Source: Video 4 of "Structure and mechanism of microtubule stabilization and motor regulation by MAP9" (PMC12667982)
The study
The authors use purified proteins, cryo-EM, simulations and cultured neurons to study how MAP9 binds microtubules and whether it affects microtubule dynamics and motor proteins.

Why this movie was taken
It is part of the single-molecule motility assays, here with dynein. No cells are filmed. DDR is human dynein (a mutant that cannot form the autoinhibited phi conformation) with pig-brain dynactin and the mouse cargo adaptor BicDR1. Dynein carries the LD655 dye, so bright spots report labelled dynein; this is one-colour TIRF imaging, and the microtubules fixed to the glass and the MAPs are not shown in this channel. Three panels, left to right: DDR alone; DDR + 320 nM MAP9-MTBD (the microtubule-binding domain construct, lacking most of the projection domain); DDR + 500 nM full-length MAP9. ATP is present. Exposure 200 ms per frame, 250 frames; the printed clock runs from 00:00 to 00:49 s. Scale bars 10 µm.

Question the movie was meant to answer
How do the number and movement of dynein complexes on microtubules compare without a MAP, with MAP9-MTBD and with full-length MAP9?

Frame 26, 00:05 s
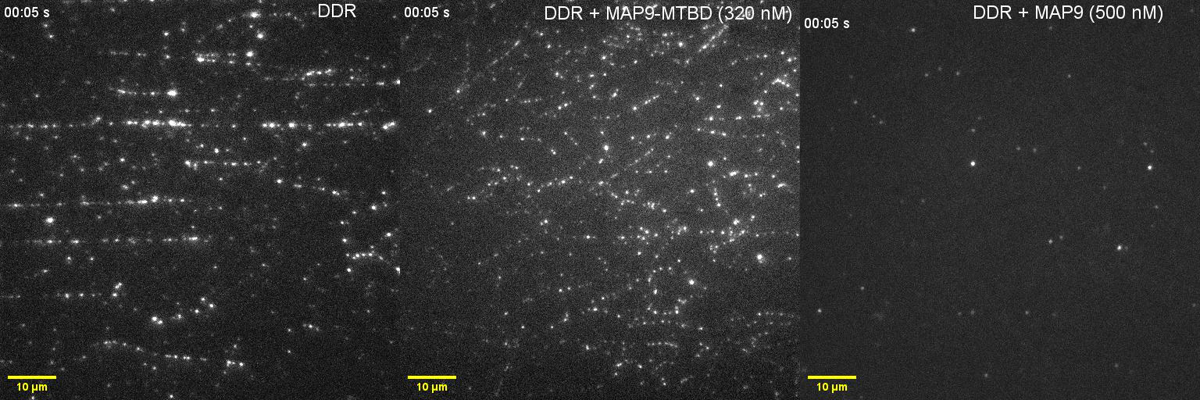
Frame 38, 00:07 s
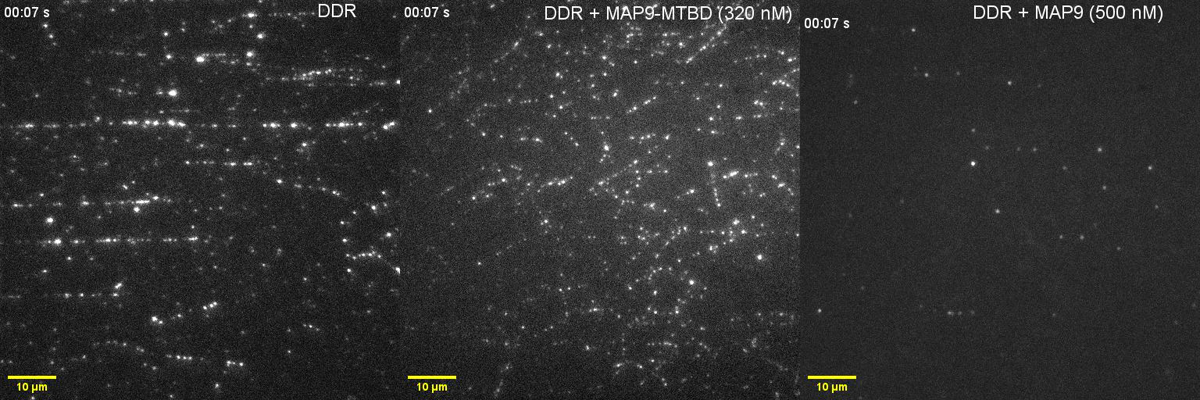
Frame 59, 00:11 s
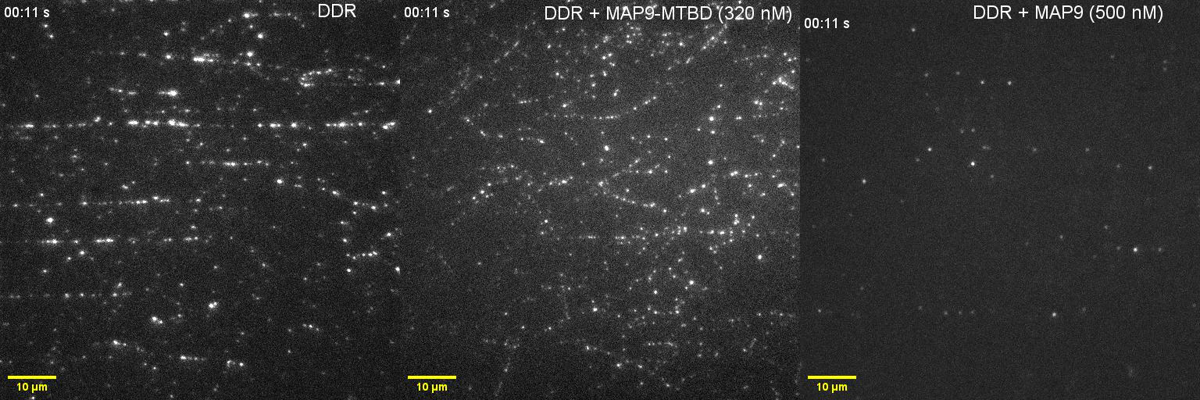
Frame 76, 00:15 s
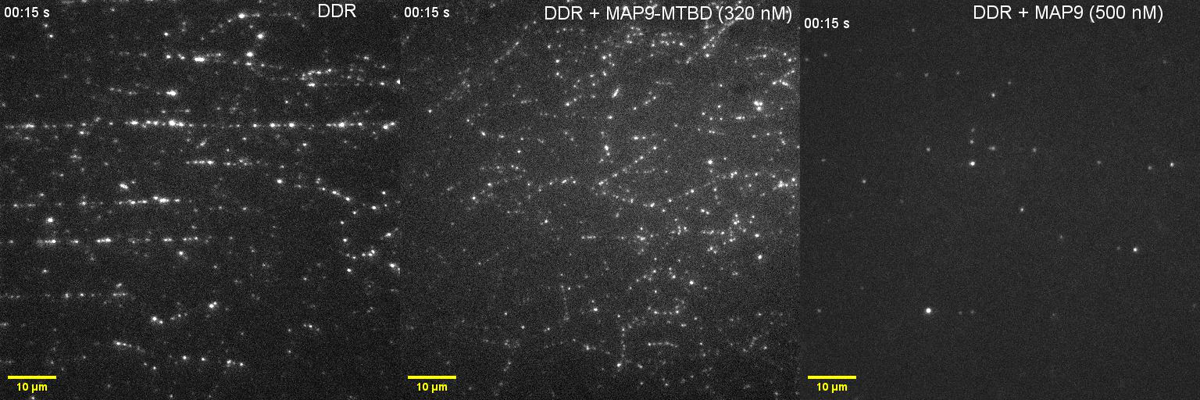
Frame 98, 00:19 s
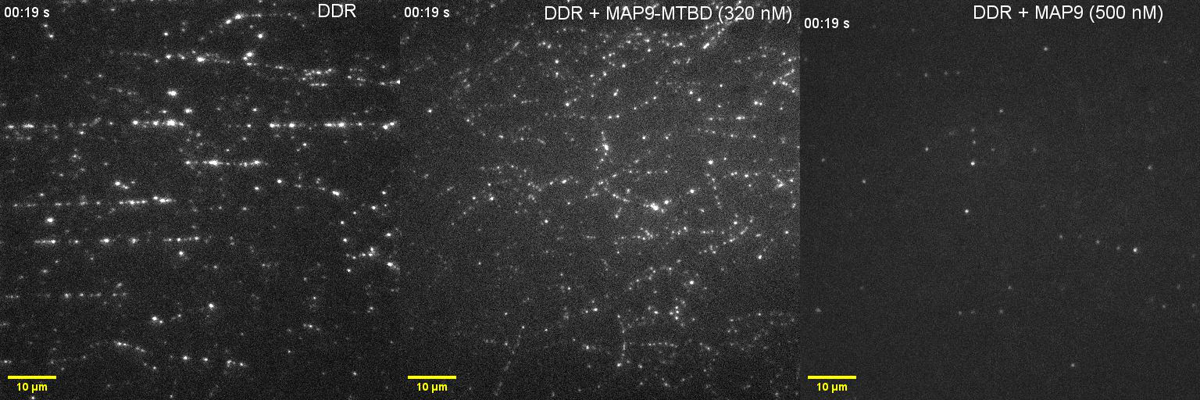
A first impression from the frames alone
With full-length MAP9, the few dynein runs share a small set of lines, as if some microtubule stretches stay permissive. Seen: dynein is sparse from the first frame, yet about twenty runs of about 2 to 8 µm occur. Several fall on the same few lines, runs on the best-used line all go one way, and some overlap in time (about 20-23 s). Median speed is close to that without a MAP. Established: dynein walks toward minus ends, so a shared direction fits one microtubule. Inference: if MAP9 blocked all lattice equally and weakly, runs should scatter across microtubules. Repeated use of a few lines suggests uneven coating, with gaps or poorly coated filaments where motors land and then walk normally. The other reading is that the field holds very few microtubules. These two readings imply very different strengths of inhibition.

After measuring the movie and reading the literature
Rare dynein runs spread over many microtubules
When the protein MAP9 coats microtubules, the few dynein motors still walking (24 runs) appear on 13 of 16 traced lines, about as chance would spread them, so this movie gives no good evidence for special open stretches, though it cannot rule out mild ones.

Full-length MAP9 strips most dynein from microtubules, and the first reader asked whether the survivors use a few permissive tracks. The decisive test, comparing runs with local MAP9 and tubulin signal, cannot be made from this one-colour movie. What can be tested gives no good support.

Projection over time reveals 16 lines, about 327 µm, against 403 µm traced in the field without MAP9, so the field is not nearly empty. Kymographs give 24 runs on 13 of 16 lines. The busiest line carries six, all in one direction, two overlapping near 20-21 s, as the reader said. Median speed is 0.69 µm/s with MAP9 and 0.76 without.

If runs fall in proportion to length, the four best lines should hold 46-79% of them; they hold 62.5% (15 of 24). Dispersion is 1.37 (P = 0.15). With one automatic detector it is 1.62 with MAP9 and 1.65 without, so what unevenness exists is not special to MAP9. Brief contacts mark the lines, 248 against 37.5 beside them, and spread evenly along them overall (P = 0.33). The three lines without runs were still touched 6-10 times.

Several results go the other way. The busiest line is a mild outlier (corrected P = 0.047). On one 51 µm line, four of four runs start within about 8 µm (P = 0.011), though pooled over four lines P = 0.16. Dropping four lines seen chiefly by a single run gives P = 0.043. Lines were found from dynein itself, so untouched filaments are invisible, and power against moderate patchiness is only 0.23-0.43.

Neither of two other movies shows significant clustering: KIF1A with MAP9, runs on 8 of 8 lines, P = 0.14; KIF5B, brief events on 12 of 12 lines, P = 0.20.

The source paper already reports the lower run frequency and suggests surface screening by the projection domain. Its Fig. 3c shows relative spread between microtubules of about 0.54 at 500 nM and 0.44 without MAP9, by my reading; Fig. 1b shows no visible gaps; dynein's footprint does not overlap MAP9. Patchy coats that exclude motors are known for tau.

I conclude ordinary sparse sampling of a broadly inhibited lattice (about 75%), with mild patchiness not excluded. A weak lead is fewer runs per brief contact with MAP9 (0.13 against 0.39), from uncalibrated panels. The cause of inhibition is untested here.

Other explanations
1. Permissive gaps or poorly coated filaments (about 15%). For: D busiest (corrected P = 0.047); 4 of 4 starts on E in one part (P = 0.011). Against: pooled within-line P = 0.16; dispersion no higher than without MAP9; D's landing rate (0.94/µm) equals C (0.95) and D2 (0.98); Fig. 1b shows no visible gaps at 500 nM, but is bright enough to hide small ones. Untested: MAP9 intensity. E may also be several filaments end to end.

2. Very few microtubules in the field (about 5%). Against: 16 lines, 327 µm, against 403 µm traced without MAP9.

3. D is a bundle (about 5%). Against: 6 of 6 runs share one direction, which does not exclude a parallel bundle. Untested: no tubulin channel.

4. Drift or spliced frames: rejected; immobile spots stay vertical in kymographs.

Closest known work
Nearest: PMC12667982 (source, opened): same assay, fewer DDR runs at near-normal speed, per-microtubule scatter plotted. What is left as new is only a negative spatial check: no significant clustering of 24 runs over 16 lines. PMC5902456 (opened, passages): tau and MAP7 form patches; tau patches first exclude K560, dynein (DDB) is little affected; there the MAP was imaged. PMC10463263 (opened, passages): uniform SEPT2/6/7 coating lowers DDB landing from 0.14 to 0.08 and 0.02 per µm per min; also slows runs. PMC8985661: abstract only. PMC7181406 (earlier MAP study): not available, unread.

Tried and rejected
Free tracking fragmented runs. The automatic counter merged two D runs, split G's run and missed faint runs on E; kept for like-for-like comparison only. Landing scan for extra lines: best scores 13.4, 12.8, 11.8 against jittered-null maxima 7.8-10.6; kymographs of three candidates show blips and no clear run; adding them gives P = 0.12. My earlier impression that KIF5B favours three long lines was withdrawn: brief events per length are compatible with even use (P = 0.20). A check failed (missing module).

